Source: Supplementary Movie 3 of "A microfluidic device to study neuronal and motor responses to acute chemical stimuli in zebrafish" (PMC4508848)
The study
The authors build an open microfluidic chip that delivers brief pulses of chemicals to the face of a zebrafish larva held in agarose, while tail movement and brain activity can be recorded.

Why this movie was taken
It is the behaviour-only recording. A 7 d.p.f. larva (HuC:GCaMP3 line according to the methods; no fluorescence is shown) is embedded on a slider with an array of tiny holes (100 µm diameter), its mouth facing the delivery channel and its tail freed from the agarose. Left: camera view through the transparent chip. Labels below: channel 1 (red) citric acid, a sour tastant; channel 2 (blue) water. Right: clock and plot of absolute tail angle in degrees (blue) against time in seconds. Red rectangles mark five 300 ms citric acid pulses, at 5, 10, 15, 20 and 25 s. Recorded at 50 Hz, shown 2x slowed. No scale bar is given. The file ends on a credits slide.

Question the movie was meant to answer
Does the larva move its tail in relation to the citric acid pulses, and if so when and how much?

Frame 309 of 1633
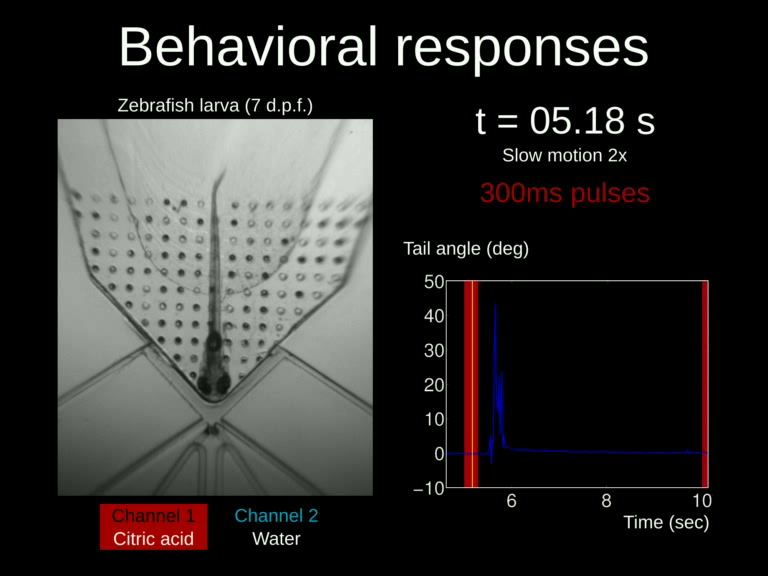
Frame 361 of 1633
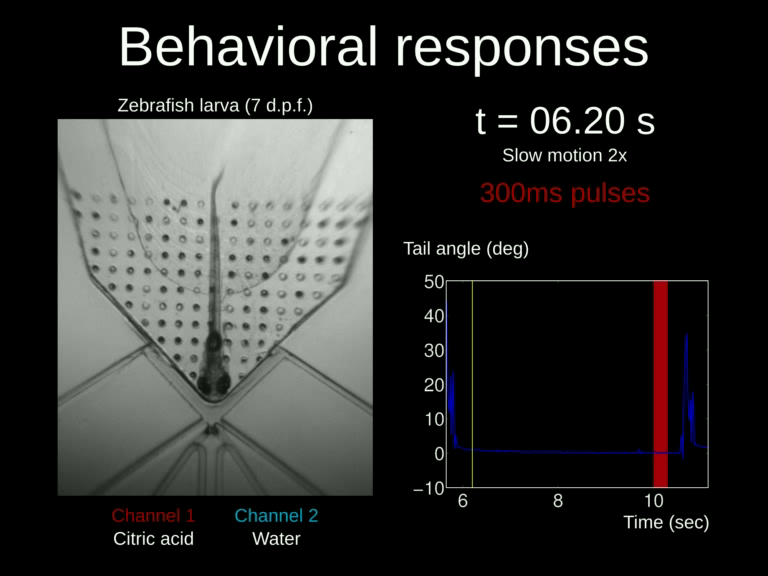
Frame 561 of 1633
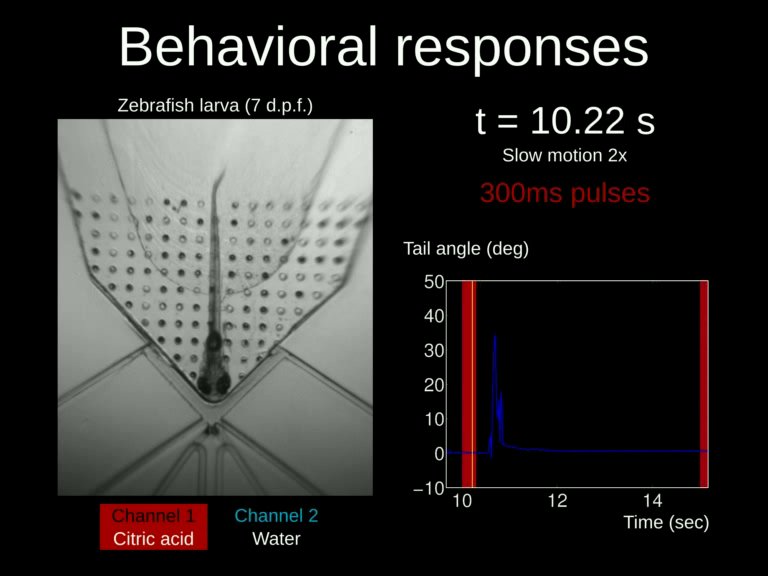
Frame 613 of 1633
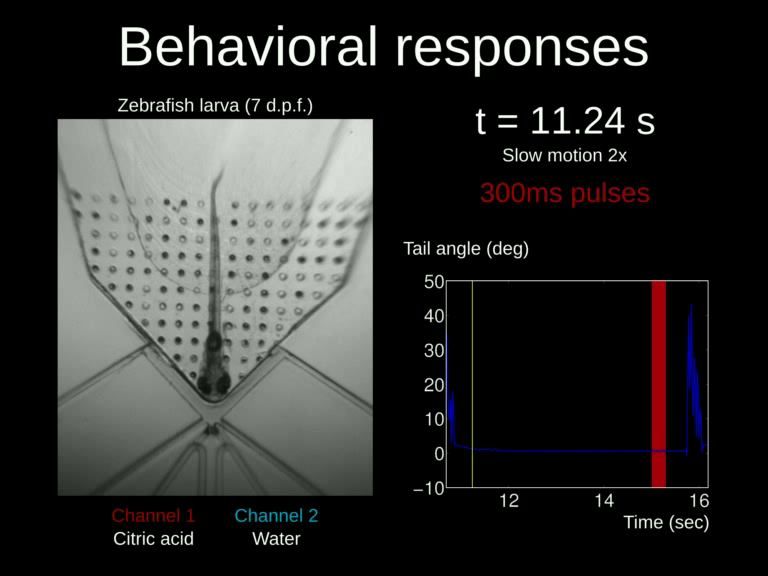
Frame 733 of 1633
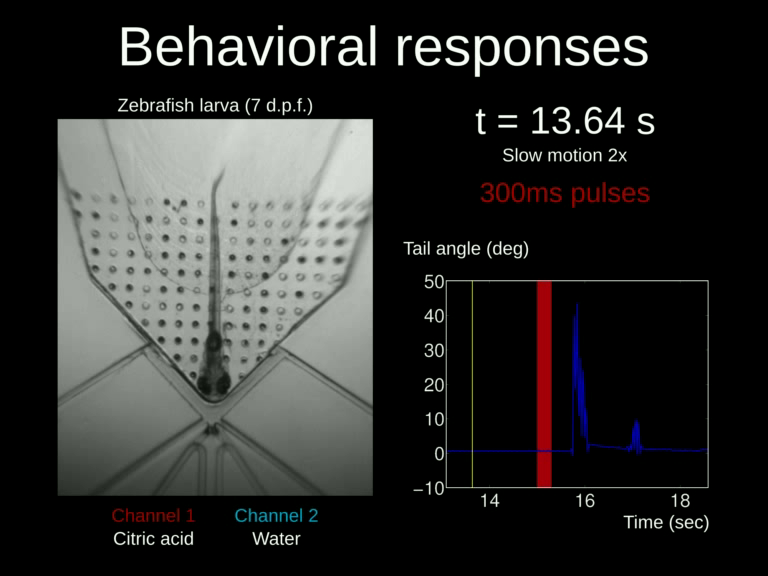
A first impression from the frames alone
Every strong bout begins after the acid is off, with a variable silent delay; offset triggering is possible. Seen: the tail stays at rest through all five 300 ms pulses. Bouts then start near 5.5, 10.55, 15.75, 20.6 and 25.55 s, about 0.5-0.75 s after onset and about 0.2-0.45 s after offset. Neither valve edge jolts the tail. Established: Mauthner-driven escapes start within milliseconds to tens of milliseconds, far faster than this. Inference: either the onset starts a slow central accumulation, or the return from acid to water (an OFF response or release from suppression) triggers the bout. One fixed pulse length cannot separate onset from offset timing, or acid from flow change. The extra delay on pulse 3 argues against passive pushing of the tail.

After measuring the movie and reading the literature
Acid's start, not its removal, likely triggers flips
In one zebrafish larva all five 300 ms acid puffs were followed by a tail flip about half a second after the puff started; the one longer-puff example in the paper shows movement while the acid is still on, which speaks against acid removal as the trigger but does not settle it.

The test that would settle this question, tail latency over all trials at several pulse lengths, cannot be run from the published files, and no tail record for water-only pulses is shown. What follows rests on one larva in Movie 3, five pulses in Movie 4, and five example traces chosen by the authors.

A larva held by the head receives five 300 ms puffs of citric acid. The first reader saw that the tail stays still during each puff and flicks afterwards, and asked whether acid removal could be the trigger.

The observation is right, in 5 of 5 pulses. First movements come about 0.52, 0.54, 0.72, 0.58 and 0.52 s after onset, or 0.2-0.42 s after the valve closes, with peaks of 34-45 degrees. The larva's own pixels agree, with no change beyond rest during puffs or at valve edges, apart from a slow background drift around puff 1. A sixth large bout comes about two seconds after the last onset, so 5 of 6 are tightly locked.

Order alone favours neither reading: across all 15 plotted responses, 13 start after the acid is off. Pulse length is what separates them. In Supplementary Figure 4c, delay from onset stays between about 0.31 and 0.56 s as the pulse grows tenfold, and in the single 500 ms example the tail moves before the acid is off. In Movie 4 the first of five bouts starts within or at the end of the drawn bar, the last only after about 2.4 s; that plot is coarse and its bars disagree with the caption by one second. A slope fitted by hand to the five examples leans to onset but does not exclude offset at the 5% level.

Plumbing does not make the delay: dye arrives and leaves within tens of milliseconds. A flow cue is unlikely, since buffer pulses give no measurable vagal-lobe activity, but it is untested for behaviour.

I judge an acid-onset response with a variable delay about 80% likely, and pure offset triggering about 12%. Timing is what is seen. That the delay is central build-up, and that the acid is sensed by taste rather than other nerve endings, is inference. Slow initiation is known in larvae for vision and sound.

Novelty is low. The source paper is the nearest known work: its caption gives the half-second delay and its supplement plots the traces that bear on the question, though the text I read never discusses it. What remains is a small re-reading of printed data. The follow-up is to measure latency in the authors' recorded trials at 50-500 ms, with tail records for water pulses.

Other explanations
(a) OFF response or release from suppression, about 12%: fits 13 of 15 bouts by order alone, including 5 of 5 in Movie 3; contradicted by the 500 ms example and, weakly, by Movie 4 pulse 1. A mixed onset-and-offset trigger is not excluded. (b) Mechanical push or flow cue, about 3-5%: tail still at both valve edges; the paper says flow stress does not change at onset or offset and buffer pulses give no measurable vagal-lobe activity (Fig. 2e). The behavioural water control is missing, so not directly excluded. (c) Acid lingering in the mouth after washout: not measured; it would be acid-driven and could blur the onset/offset distinction. (d) Chance: 5 of 5 pulses followed by a 34-45 deg bout starting within 0.5-0.75 s, against one other such bout in 30 s; very unlikely. (e) Accumulation to threshold versus a random fixed-rate trigger: not separable. (f) Trigeminal or skin acid sensing instead of taste: not excluded.

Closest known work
Nearest: PMC4508848 itself (opened): same experiment, delay stated in a caption, tail traces plotted for five durations; what it leaves unsaid is the onset-versus-offset comparison. PMC4436576 (opened in passages): larvae begin swimming to visual motion after >1.5 s, modelled as accumulation or a random process; same slow initiation, different sense. PMC3281131 (opened in passages): long-latency C-bends, weaker and more variable than short-latency ones; to sound. PMC9840631 (opened in passages): Fish-on-Chips, cadaverine with tail tracking; no acid latency or OFF response in the passages read. Abstract only, not opened: PMC3790754 (rat brainstem taste time courses), PMC11449909 (moth odour duration and offset coding). Left as new: only the measured per-pulse latencies and their reading against pulse length, which is re-analysis of printed traces.

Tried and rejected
First trace extraction cut off the lower plot; corrected calibration gave the onsets used. Pixel change seemed to jump at some pulse edges; grouping by file-frame phase showed a compression rhythm present at rest too. Movie 1 not measured because it shows dye only. Movie 4 calcium cannot time onset versus offset: imaging at 1.95 Hz. Eight searches found no report of offset-triggered acid responses in larval zebrafish; searches cover titles and abstracts only.

